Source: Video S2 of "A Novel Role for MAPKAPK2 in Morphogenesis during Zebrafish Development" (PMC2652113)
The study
The authors examine epiboly, the early process in which the blastoderm spreads over the yolk cell, using betty boop (bbp), a maternal-effect zebrafish mutant with an epiboly defect. Embryos called bbp come from homozygous mutant mothers, whatever the father's genotype.

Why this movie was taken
To look at the yolk syncytial layer, a layer of the yolk cell beneath and at the edge of the blastoderm that contains many nuclei. Sytox Green, a nuclear dye, was injected into this layer at the 1000-cell stage, so the bright spots (shown in grey) are yolk syncytial nuclei. The paper calls those under the blastoderm internal and those at its margin external. Live embryos were mounted in 0.12% low-melt agarose and imaged on a Zeiss Axiovert 200 during epiboly. Both are seen from the animal pole: wild type (wt) on the left, an age-matched bbp embryo on the right. There are 22 frames; frame interval and scale are not stated.

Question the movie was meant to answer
How are the yolk syncytial nuclei distributed, and how do they behave over time, in wild-type and bbp embryos?

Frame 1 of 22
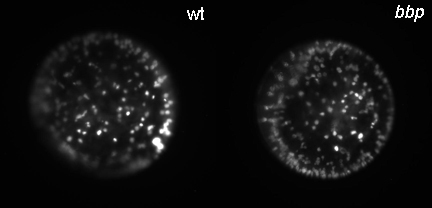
The yolk syncytial layer (YSL) is a shared cytoplasm at the yolk cell surface. In zebrafish it forms around the 1000-cell stage, when marginal blastomeres fuse with the yolk cell and release their nuclei into it. These nuclei divide a few more times together and then leave the cell cycle. As epiboly starts, external nuclei move beneath the blastoderm or toward the vegetal pole, while the YSL, through yolk microtubules and later a contractile actomyosin band at the margin, helps draw the blastoderm over the yolk. The blastoderm is unlabelled here, so the Sytox-stained nuclei report the YSL alone, and the comparison asks whether losing maternal bbp function disturbs their placement or movement.

Both embryos already have a populated YSL: nuclei lie scattered and well separated across the animal face, presumably internal, and crowd toward the periphery, where external nuclei probably contribute. The bbp embryo therefore made a YSL and spread nuclei beneath its blastoderm. Its peripheral band looks denser and more continuous, with some nuclei in short radial rows, but much of the wild-type rim is out of focus, so this is not yet a phenotype. The very bright wild-type cluster at the rim probably took up more dye, perhaps near the injection site. One frame cannot show movement.

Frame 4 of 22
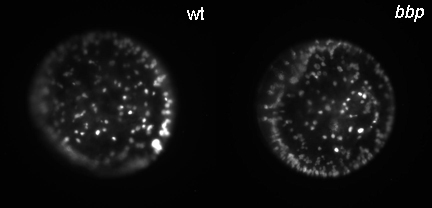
The YSL is beginning to spread, and single nuclei are being repositioned within its shared cytoplasm. In wild type the internal nuclei draw apart along both axes, by about 3% over these three steps. In bbp they spread by a similar amount along one axis, with stronger local movements on top: one bright pair shifts about a nuclear diameter toward the nearby margin, the brightest nucleus shifts about as far inward, and an elongated neighbour turns. Because the directions differ, whole-embryo drift cannot explain them; local cytoplasmic flow or microtubule-based transport probably contributes. The general spreading may come from the YSL widening as the blastoderm starts to expand.

I see no clear nuclear division in either embryo, which fits the known exit of these nuclei from the cell cycle before epiboly (PMC12912265). The crowded bbp marginal band and its radial rows stay nearly in place, except on one flank, where the outermost nuclei begin to edge inward. A faint speckled patch becomes more distinct among the bbp internal nuclei; it could be dye aggregate or an abnormal or fragmenting nucleus.

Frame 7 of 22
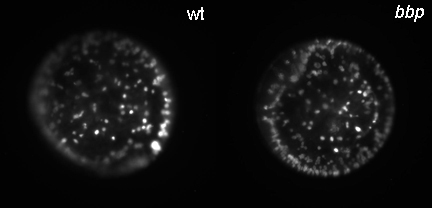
In wild type, the internal YSL nuclei keep spreading apart, now about 5% farther from one another than at the start. Nuclei nearest one side of the embryo shift toward that side, those opposite shift the other way, and a few near the bright marginal cluster edge outward. Each moves only a fraction to about half a nuclear diameter, but the divergence is coherent and not explained by drift of the whole embryo. Probably the shared cytoplasm is expanding or flowing as epiboly begins, carrying nuclei with it.

In bbp, internal spreading is weaker and mixed with local movement: the brightest nucleus elongates and continues inward, while a small group nearby rearranges into a short row. At the bbp margin most of the band holds its position, but on one flank its outermost nuclei have moved in by more than a nuclear diameter since the start, narrowing the band there. In other zebrafish embryos the external YSL narrows gradually by local contraction (PMC8585776), so this is probably ordinary early behaviour, although tilt could add to it. I see no clear nuclear divisions, and the speckled patch persists.

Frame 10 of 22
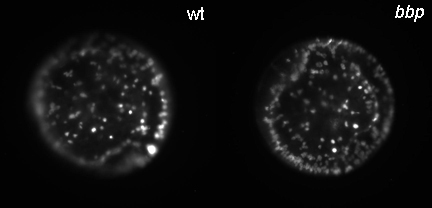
The peripheral YSL nuclei are now organizing into lines, while the internal spreading stops. In wild type, a loose string of nuclei near the very bright cluster moves inward and tightens into a nearly continuous curved row, with a dim gap between it and the rim; the cluster slides along the rim. In bbp, patchy groups on both flanks similarly join into arcs inside the rim, with many nuclei remaining outside one of them, while one part of the marginal band loosens and widens inward. The lines probably mark a boundary in the YSL. In the study's side-view movie, a broad wild-type belt of external nuclei thins to a beaded line at the margin, so some of these rows may be that belt compacting; the unlabelled blastoderm leaves this unproven.

Much of the change falls in the first step, when nuclei of both embryos move about twice as far as in the steps around it. A longer gap between frames is likelier than a sudden event shared by two embryos. Wild-type internal nuclei mostly share a small sideways shift, and some begin to move inward. In bbp, the short internal row breaks up or loses focus.

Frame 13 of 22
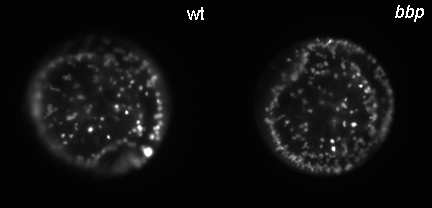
Wild-type YSL nuclei have switched from spreading to drawing together, while most bbp internal nuclei stay nearly in place and rearrangement there is concentrated at the periphery.

In wild type, internal nuclei, the marginal row and the bright cluster all shift the same way, but the embryo's outline shifts with them by nearly the same amount, so this shared part is drift of the whole embryo. Beneath it the internal nuclei close up by about 2%, more along one axis. The curved row moves inward by most of a nuclear diameter, and a dim peripheral band on the opposite side also moves inward and sharpens into an arc. Approach from opposite sides is not what tilt alone would give; contraction or flow of the YSL toward the animal pole probably contributes, as could the external YSL narrowing toward the blastoderm margin.

In bbp, internal spacing barely changes. One flank's thin arc loosens into separate nuclei, with a clearer gap between them and the rim, so the tightening there did not last. The opposite arc persists, and the marginal band remains crowded.

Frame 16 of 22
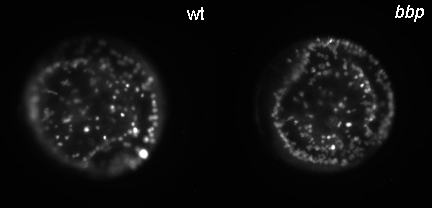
The bbp marginal YSL is suddenly pulled inward on two adjoining sides, almost entirely in the last step of this interval. There the nuclear band moves in by roughly 8% of the embryo's radius, exposing a faint rim of yolk cell whose outline does not move, while the opposite rim stays put. Nearby internal nuclei are pushed inward and the brightest one shifts toward the incoming band. Such converging motion is not whole-embryo drift, though tilt could contribute. Probably contractile actomyosin is tightening part of the margin. bbp is known to lose Mapkapk2 and its margin constricts abruptly and too early; in the study's side view of another bbp embryo one side of the nuclear margin also lifts just before collapse. Actomyosin is unlabelled here. The inner arc beside the stationary rim also becomes more continuous.

The wild-type embryo keeps drifting as a whole, and its internal nuclei draw about 3% closer. The curved row moves inward by about a nuclear diameter, straightens and links up with the bright internal group, while the arc opposite approaches it, so wild type shows gradual gathering of YSL nuclei rather than a sudden constriction.

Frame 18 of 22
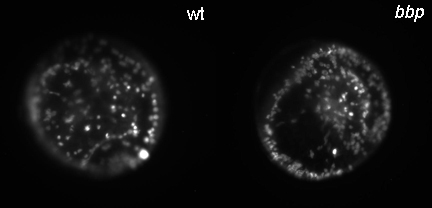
The bbp yolk cell is deforming abruptly and its YSL is being torn out of its even arrangement. The inward pull at the margin is released within one step, and the band then swings outward past its former position. Internal nuclei on that side are first displaced modestly, then nearly all are gone from a large nucleus-free area, while others crowd into a hazy cluster on the opposite side. Stretched streaks of signal trail across the gap, suggesting fast bulk flow or shear of the shared cytoplasm rather than transport of single nuclei; some nuclei may have left the focal plane. A contracting margin could squeeze the yolk so that it swells out on one side, carrying the band outward, while the internal YSL shrinks toward the other. In the study's side view of another bbp embryo, internal nuclei pack together away from a lobe of yolk swelling out below the margin. The brief pull and release resembles the embryo-wide shimmying reported to precede constriction in bbp. I see no rupture.

The wild-type embryo stops drifting and begins to move back. Its internal nuclei draw about 3% closer, and the curved row bows further inward and becomes more continuous.

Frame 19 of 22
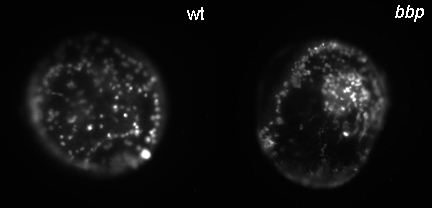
The bbp yolk cell is now losing its form, and its YSL is collapsing with it. Internal nuclei that were a loose, hazy group pack into one compact cluster, and the brightest nucleus outside it lies nearer to it. The crowded marginal band on the far side of the nucleus-free area largely disappears, leaving diffuse signal and faint specks, while the remaining flank breaks into clumps. The embryo also changes from nearly round to oval, more than a tenth longer than wide, bulging on the side that lost its band.

Long curved streaks run from the cluster toward the bulge; these are probably nuclei or chromatin drawn out by rapid flow, which strengthens the case for bulk shear. Together this fits yolk being squeezed out past an over-constricted margin while the internal YSL contracts to a small area, as the study's side view shows in another bbp embryo before any rupture. No breach or escaping yolk is visible here, and some band nuclei may have been carried out of focus on the bulge.

The wild-type YSL stays intact; the whole embryo continues to move back, and its nuclei draw slightly closer together.

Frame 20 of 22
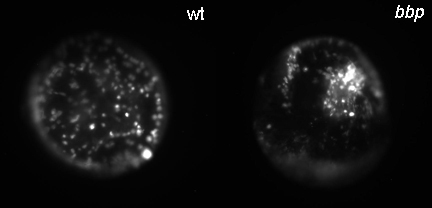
The bbp YSL continues to collapse, and its internal nuclei crowd so tightly that many can no longer be told apart. In the cluster, nuclei that were still distinct merge into an intensely stained mass on the side nearest the rim, with smaller bright bodies trailing below it. The signal saturates there, so overlap of packed nuclei is the simplest reading; crushed nuclei or condensing chromatin are possible but not shown. One very bright nucleus sits at the edge of the cluster.

The marginal band is also breaking up in view: only a short, narrow string remains on one flank, while the rest fades to blur or scattered specks. The long streaks beside the cluster shorten and dim, so the strongest shear there may have passed. The embryo remains oval, and the bulging side now carries a broad hazy crescent with few distinct nuclei. This is probably swollen yolk surface out of focus, with dye-stained cytoplasm or displaced nuclei on it; leakage would look similar, and I still see no breach.

The wild-type embryo keeps moving back, and its nuclei keep their relative order while drawing slightly closer.

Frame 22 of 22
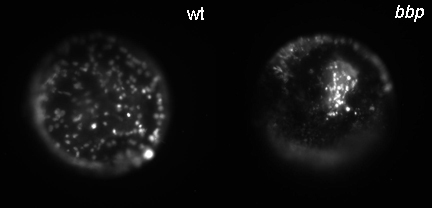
The bbp YSL is still being reshaped by bulk movement, but many of its nuclei survive as separate bodies. The intensely stained mass first breaks up into distinct spots, which shows that overlap explained much of it, and the cluster then narrows into a column with smooth, nucleus-poor haze at one end, perhaps dye in displaced cytoplasm or leaked chromatin.

The flank string swings out to the rim, streaking as it goes, and a broad band of nuclei now lines that edge, so some marginal nuclei that had dropped from view were displaced rather than lost. The bulge recedes and the outline becomes rounder without clearly shrinking, which points to yolk being redistributed or the embryo turning more than to yolk being lost. The hazy crescent on that side remains, and no breach is visible.

Wild-type nuclei shift together and draw another 2% or so closer, with the curved row still intact. Both embryos began with widely distributed YSL nuclei. Wild type then gathers them gradually while keeping their layout; in bbp that layout is lost within a few frames, probably because the yolk cell fails mechanically.

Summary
The yolk syncytial layer (YSL) is a shared cytoplasm at the yolk surface. In zebrafish, its microtubules and marginal actomyosin help pull the blastoderm over the yolk, so its nuclei need a mechanically stable yolk cell beneath them. No clock is shown, so times are frame numbers; a jump in both embryos between frames 7 and 8 suggests uneven intervals. At frame 1 both embryos had scattered, presumably internal nuclei and peripheral nuclei, with the bbp peripheral band looking more crowded. Through frame 7 internal nuclei spread apart, by about 5% in wild type and less evenly in bbp, without clear divisions. Wild-type nuclei then gathered gradually, ending about 13% closer than at frame 8, while the embryo drifted one way to frame 17 and back afterwards. Peripheral nuclei lined up in rows in both. In bbp, the external band narrowed on one flank early, then part of the margin jerked inward at frame 16 and rebounded at frames 17 and 18. By frame 18 one side of the animal face had emptied of nuclei; by frame 19 the embryo was oval, with packed nuclei and streaks of signal. By frame 22 a narrow cluster remained. Over-constriction of the margin squeezing out yolk is probable, but neither actomyosin nor a breach was visible.

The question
The movie answers partly. Early distribution is broadly similar: bbp makes a YSL, populates its internal area and periphery, and spreads its nuclei at first (frames 1 to 7). From frames 10 to 16 wild-type internal nuclei draw together while bbp ones barely do, a difference seen in one embryo each. Behaviour differs clearly later: wild-type nuclei keep their layout, whereas bbp nuclei are abruptly displaced and clustered (frames 16 to 22, most clearly 18 to 20). A side view of another bbp embryo in the same study shows the same packing of internal nuclei, opposite a lobe of yolk swelling past the margin, so the collapse is not unique to this embryo. The denser bbp margin is suggestive, but blurred parts of the wild-type rim prevent a fair comparison. Without a blastoderm label, internal and external nuclei are inferred by position, and an animal-pole view cannot follow vegetal movement. The cause of the collapse is not shown.

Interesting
1. Wild-type internal nuclei spread, then reverse and gather (frames 8 to 22), with a curved row and an opposite arc both moving inward. The gathering continues when the embryo's drift reverses, so drift does not cause it. I am confident of the gathering, less of its cause; YSL contraction, cytoplasmic flow or changing yolk shape could each do it. Light-sheet imaging of nuclei with membrane, actin and microtubule reporters, then disrupting each filament system, would test this.

2. The bbp collapse is lopsided and begins with a brief one-sided pull and release at the margin (frames 15 to 18) before internal nuclei pack together on the other side. Uneven marginal tension or a local weak point could drive bulk flow. I am confident of the asymmetry, not its origin. Live myosin and calcium imaging with yolk-particle tracking, and local laser cuts of the margin, would help.

3. A speckled patch lies among bbp internal nuclei well before collapse (frames 3 to 17). It could be a fragmenting nucleus, suggesting earlier YSL damage, or dye aggregate. Confidence is low. A histone reporter without Sytox, plus DNA-damage and nuclear-envelope staining in several embryos, would distinguish these.

